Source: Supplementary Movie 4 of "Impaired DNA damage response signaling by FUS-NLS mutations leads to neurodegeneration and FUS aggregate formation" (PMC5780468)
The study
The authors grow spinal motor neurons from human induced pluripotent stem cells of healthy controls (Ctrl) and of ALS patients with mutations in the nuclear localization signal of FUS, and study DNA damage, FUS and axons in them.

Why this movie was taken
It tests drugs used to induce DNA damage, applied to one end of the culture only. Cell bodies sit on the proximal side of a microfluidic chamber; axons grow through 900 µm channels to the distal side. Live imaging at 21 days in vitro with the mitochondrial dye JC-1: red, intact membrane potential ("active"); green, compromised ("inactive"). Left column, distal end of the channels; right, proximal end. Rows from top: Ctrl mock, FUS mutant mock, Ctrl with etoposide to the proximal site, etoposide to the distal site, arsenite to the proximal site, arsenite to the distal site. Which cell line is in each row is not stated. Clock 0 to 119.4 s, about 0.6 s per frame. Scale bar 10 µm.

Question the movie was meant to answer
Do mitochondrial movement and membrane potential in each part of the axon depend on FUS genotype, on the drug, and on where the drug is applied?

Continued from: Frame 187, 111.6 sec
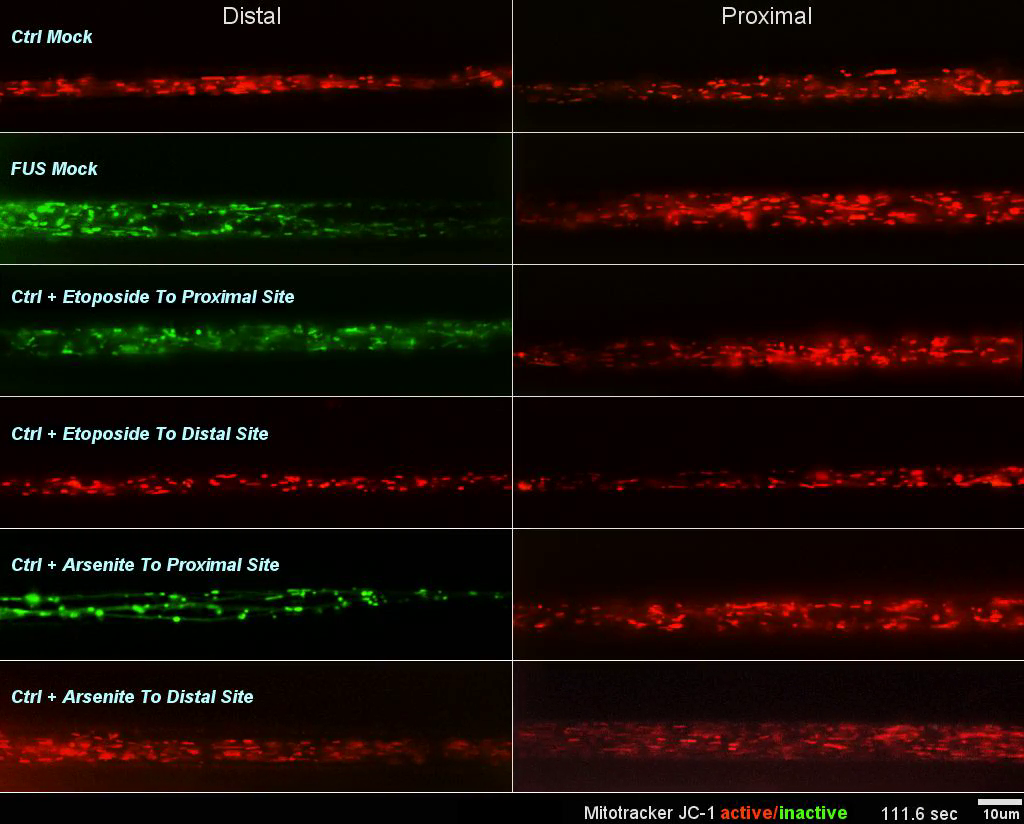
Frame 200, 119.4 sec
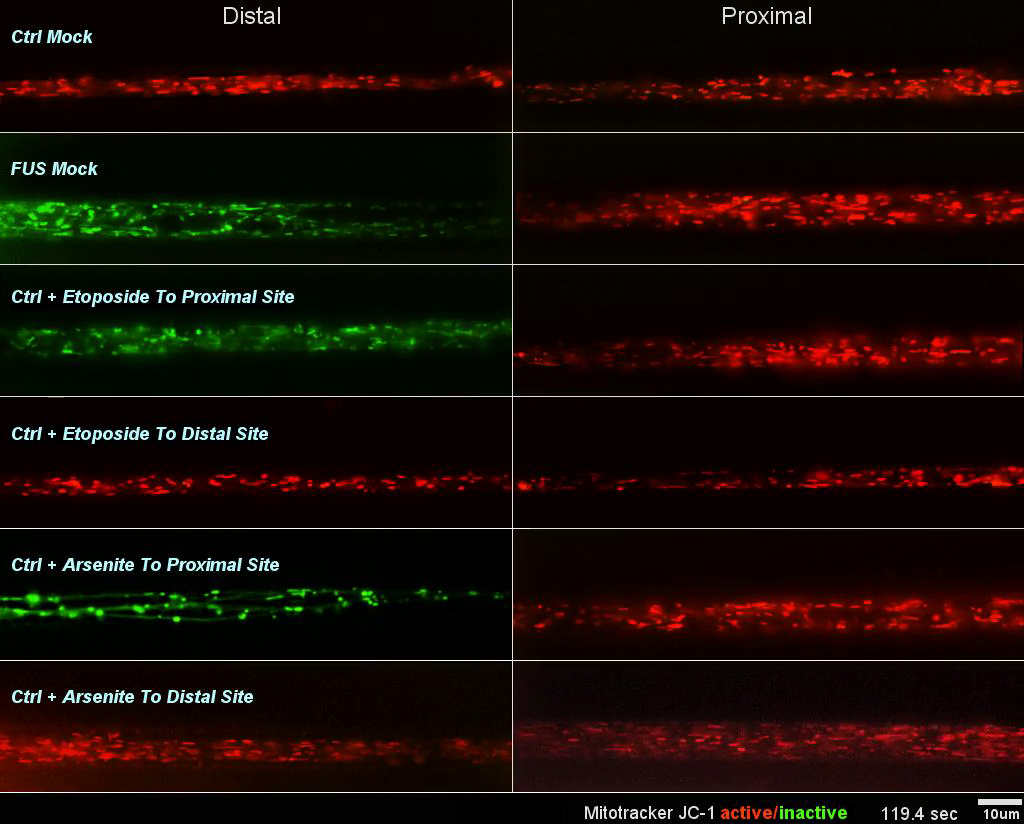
Polarized axons are still moving mitochondria as the recording ends. Near the soma of untreated controls, the long rod keeps running outward along the bundle edge, about 8 µm more in these 8 s, and overlaps and passes docked mitochondria without dragging them along. Docked and moving mitochondria thus share the bundle edge, probably in the same or adjacent axons. Proximal mitochondria after distal arsenite also keep running, mostly outward, while the main proximal clusters after distal etoposide or proximal arsenite stay docked, with single movers between them.

The bright distal beads after proximal arsenite end in the places they held at the start, on axons that remain continuous. Most distal mitochondria in FUS mutant axons and after proximal etoposide also stay put. No segment switches its JC-1 state over two minutes, so the movie captures established failure, not its onset. Whether lost potential starves the motors, or failed transport leaves old mitochondria to depolarize, would need imaging from the time of dosing; restoring the potential and watching for movement would test the first idea.

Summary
Motor axons depend on mitochondria that respire in place and on motors that carry a minority of them past docked neighbours. From 0 s, JC-1 shows polarized mitochondria at the proximal end in all six conditions. Distal mitochondria are also polarized in untreated controls and after distal etoposide or arsenite, but depolarized in untreated FUS mutant axons and in controls given either drug proximally. No segment visibly switches state by 119.4 s, so the loss preceded imaging.

Every polarized segment carries directed runs, often near 1 µm/s, as when a rod about 5.5 µm long runs outward from the soma side of untreated control axons between 96.6 and 119.4 s. None of the three depolarized distal segments does: after proximal arsenite the bright beads keep their spacing throughout on continuous axons, and most distal mitochondria in FUS mutant axons and after proximal etoposide stay put. A few faint organelles creep in FUS mutant axons, one moving 12 µm between 50 and 84 s. Injury at the soma probably starves or blocks the distal axon, but the link itself is not imaged.

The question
The movie answers this clearly in these examples. Potential depends on genotype and dosing site: mutant FUS or either proximal drug goes with distal depolarization, whereas distal dosing spares both ends. Every frame from 0 to 119.4 s shows this.

Movement follows the same split. Tracking finds 25 to 39 run segments longer than 4 µm in each polarized distal panel and none in the depolarized ones, where an added test mover at 30% of the local contrast would have been found. Proximal runs persist in all six rows, fewest after proximal arsenite. If the panels follow the channel, proximal runs go mainly outward in untreated controls, FUS mutants and after proximal etoposide. They go mainly toward the soma after distal etoposide, as do distal runs after distal arsenite, so distal dosing may shift direction without stopping transport.

Drug identity does not change the main pattern. FUS mutant neurons received no drug, and single bundles cannot establish reproducibility or prove DNA damage as the cause.

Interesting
1. The distal block is probably not specific to mitochondria or to JC-1. In another movie of this study, lysosomes also nearly stop distally in FUS mutant axons and after either proximal drug, yet run after distal dosing; in a third, a different mitochondrial dye shows the same distal stop in FUS mutants but movement in the corrected line. That favours a general fault, such as tracks, motors or energy, over mitochondrial docking alone. Low potential need not mean low ATP: uncoupling left ATP in axonal mitochondria largely unchanged in other neurons (PMC5813116). Imaging ATP and microtubule plus ends in the distal axon would separate these.

2. Proximal mitochondria stay polarized and mobile while distal ones are depolarized and arrested, so a boundary should lie somewhere along the channel. It could mark a limit of supply from the soma or a change in the tracks. I am confident of the contrast, but not that both panels show the same axons. Imaging whole single axons, with photoactivated mitochondria crossing the boundary, would locate it.

3. Depolarized axons stay continuous for two minutes with no visible breakage, so their failure might still be reversible, which is a guess. In rat hippocampal neurons, axonal transport stopped by peroxide partly recovered after washout (PMC3407799). Near-round mitochondria are commoner after either proximal drug than in FUS mutants, and arsenite also leaves sparse, thin axons, so recovery may differ. Washing out the drug, then following ATP, potential and movement for hours, would test it.

